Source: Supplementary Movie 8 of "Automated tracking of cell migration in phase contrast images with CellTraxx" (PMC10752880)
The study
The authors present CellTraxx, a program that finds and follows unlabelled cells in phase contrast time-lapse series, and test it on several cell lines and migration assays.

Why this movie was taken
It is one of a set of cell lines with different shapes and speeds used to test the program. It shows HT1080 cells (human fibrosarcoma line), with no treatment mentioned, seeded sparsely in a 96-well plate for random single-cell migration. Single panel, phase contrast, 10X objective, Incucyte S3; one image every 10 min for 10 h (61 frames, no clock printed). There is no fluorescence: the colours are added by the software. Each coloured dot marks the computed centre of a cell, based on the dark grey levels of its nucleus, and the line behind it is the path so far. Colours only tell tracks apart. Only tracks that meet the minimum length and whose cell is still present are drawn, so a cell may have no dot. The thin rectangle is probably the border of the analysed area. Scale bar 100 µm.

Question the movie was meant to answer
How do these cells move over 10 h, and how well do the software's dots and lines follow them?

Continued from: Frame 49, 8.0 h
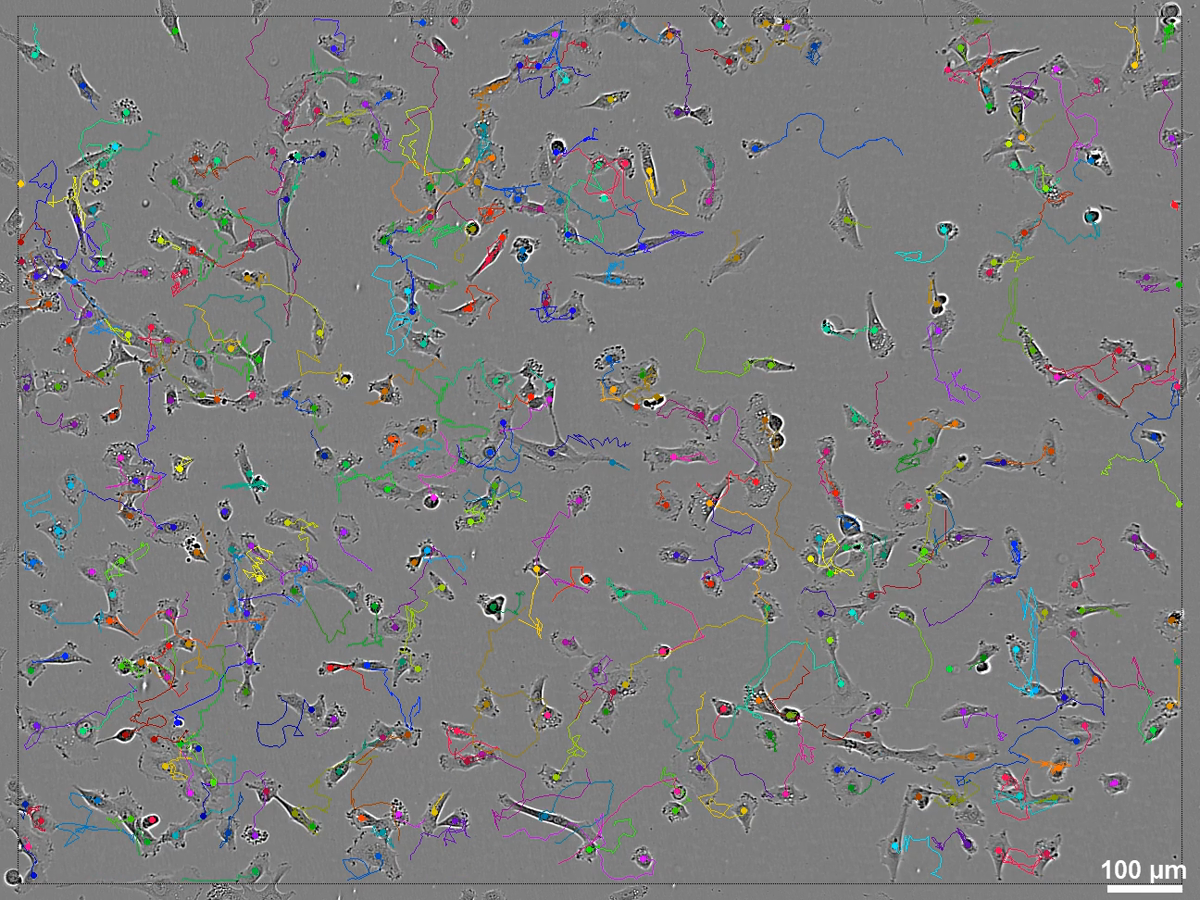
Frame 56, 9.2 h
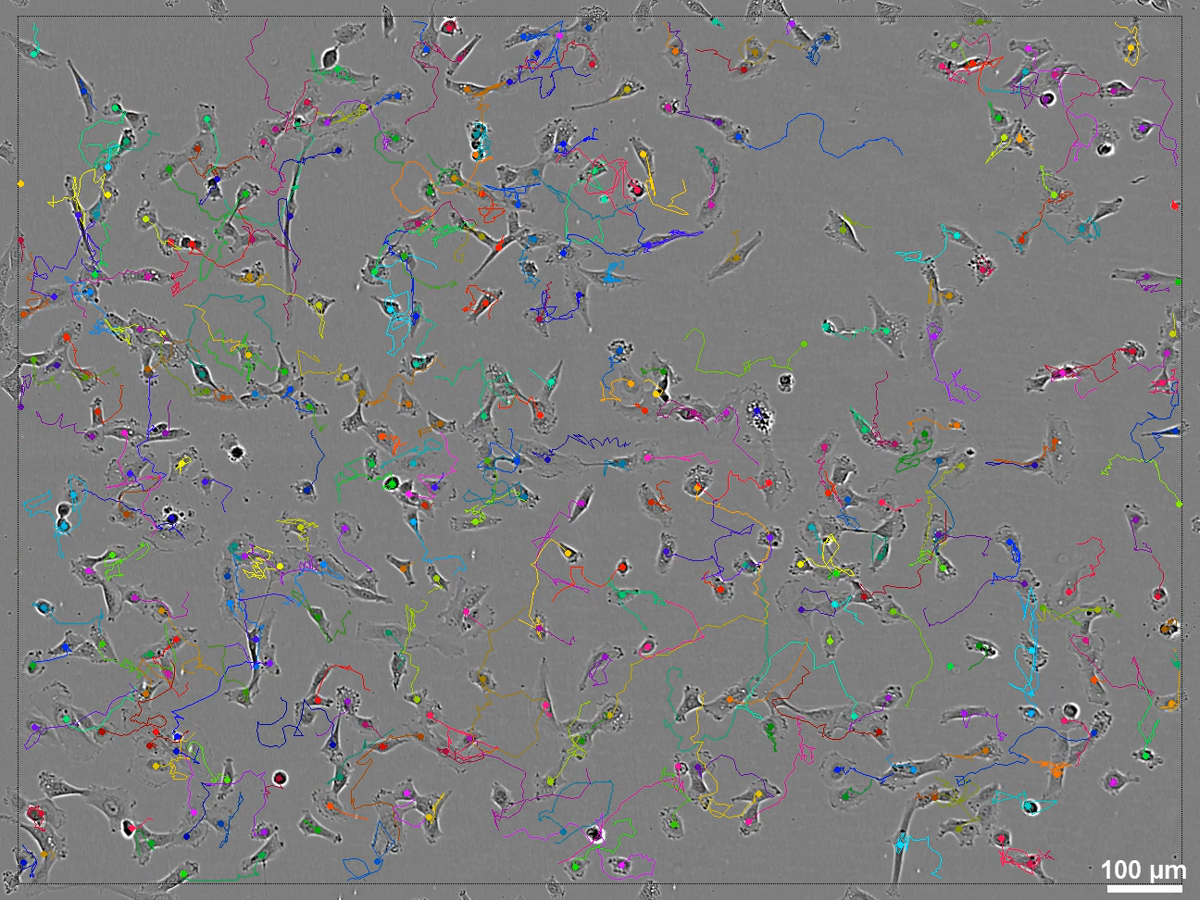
Many of these cells complete rounding, division and respreading in about an hour. In the lower middle, one cell is round by 8.3 h, dumbbell-shaped by 8.8 h and has flattening daughters by 9.2 h. A teardrop cell in the lower left is faster, round by 8.2 h and a pair by 8.3 h. A bright cell left of centre is a pair by 8.7 h, and its site holds a broad, very thin cell by 9.0 h, probably as new adhesions let lamellae expand. By contrast, the upper-centre cell that rounded at about 6.5 h stays round until about 8.5 h and is flat by 9.2 h.

The slow pair right of centre instead becomes a heavily blebbing cluster, so my slow-adhesion explanation looks weaker; death of at least one daughter is possible, though blebbing alone does not prove it. Another cell on the left keeps blebbing from about 8.3 h. The small lobed cell left of centre, however, flattens again by 8.7 h without a visible division, which argues against death.

At lower right, the two end-to-end cells part by 8.2 h and the granular one loses its long tail by 8.8 h, as delayed rear release would predict.

A barely moving spindle on the left rounds by 9.0 h and loses its track. Right of centre, a dot apparently drifts off a cell that has rounded, so rounding can both end and distort paths.

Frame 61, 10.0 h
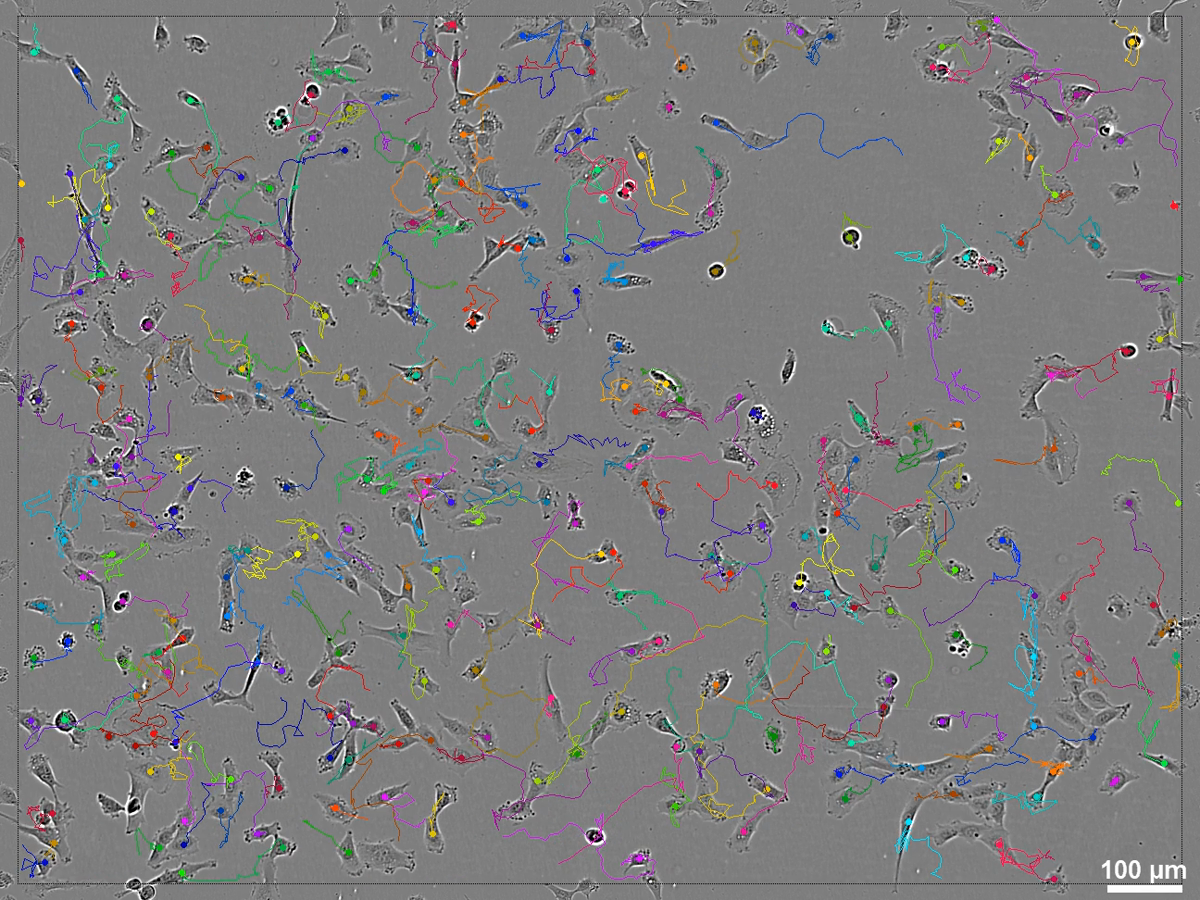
HT1080 cells end the movie as they began, crawling, rounding and dividing out of step, with no shared direction. Division remains quick: one lower-left cell is round by 9.3 h, a pair by 9.8 h and has flattening daughters at 10.0 h, while another at the far left goes from round at 9.7 h to a pair at 10.0 h. Two isolated cells in the sparse upper area round by 9.5 and 9.8 h and remain undivided, probably in early mitosis. By contrast, a lower-left spindle contracts by 9.5 h and is flat again at 10.0 h without an obvious furrow, so brief adhesion loss can also cause rounding. The left-hand spindle that rounded by 9.0 h is still unspread and undivided.

The blebbing cluster right of centre has not recovered, making death somewhat more likely. The granular long cell at lower right, having lost its tail, stretches again from roughly 105 to 140 µm, so rear release is followed by new elongation.

Over 10 h, most paths bend or double back, so net displacement understates crawling. The track that drifted off a rounded cell is gone, but border dots without cells persist.

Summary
HT1080 cells crawl singly by repeated protrusion, adhesion and rear release, and detach to divide. At 0 h many are compact with ragged margins; by 2.7 h more are elongated, with paths in all directions. The fastest early cells average roughly 1 µm/min while others barely shift. Some trail long processes, which suggests slow rear release; one at lower right loses its tail by 8.8 h and then stretches again. Paths bend and loop through 6.2 and 8.0 h, although one isolated cell at upper right ends about 255 µm from its start after a path of about 390 µm. The sparse area around it never fills, as expected without a shared cue.

Mitosis interrupts migration throughout. Many cells round, divide and flatten within about an hour, but one lone central cell stays round from 2.7 h until at least 3.8 h, with elongated daughters by 5.2 h, and an upper-centre cell stays round from about 6.5 to 8.5 h. Rounding does not always mean division: a lower-left spindle contracts by 9.5 h and is flat again at 10.0 h. A few cells become granular or bleb persistently and may be dying. Actin, integrin and myosin roles are inferred from other work.

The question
The movie answers it partly. It clearly shows individual, unguided crawling with limited persistence, broken up by division (2.7, 6.2 and 10.0 h).

Most dots sit on nuclei, and isolated flat cells are followed well, such as the upper-right cell. Tracking is less reliable in clusters, during rounding and at the border, where one dot without a cell stays put from 0 to 10.0 h. At about 4.5 h in the lower left, a dot jumps from a spindle to a new daughter beside it. At the right, repeated straight up-and-down segments by 6.2 h could be real reversals or swaps between neighbouring nuclei, so apparent backtracking there is uncertain. Lost tracks and undrawn cells prevent an error rate or population speed from being judged by eye.

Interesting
First, time spent rounded varies widely. The upper-centre cell may have had delayed chromosome alignment holding the spindle checkpoint on; the central cell blebbed before becoming smoothly round, so poor adhesion may explain part of its delay. The delays are clear but their causes are guesses; H2B and tubulin imaging, with brief checkpoint inhibition, would test them.

Second, the left-hand cell that rounded by 6.0 h left a thick process that swung loose, and one daughter spread over a thin apron beside it by 6.8 h rather than along it. In other work, daughters respread along retraction fibres, and oncogenic Ras severs these and lets daughters leave the mother's footprint (PMC7614879). This N-RAS-mutant line might do the same, but this rests on one case. Membrane and integrin imaging on micropatterns, with and without MEK or ROCK inhibition, would test it.

Third, a trio of round bodies (2.7 h) arose when a flat cell rounded and split beside an older bright body, and partly spread by 4.0 h, so it needs no multipolar division. A pair right of centre (8.0 h) became a blebbing cluster. Death of daughters could explain this, with low confidence. Chromosome labels plus a caspase reporter would test it.

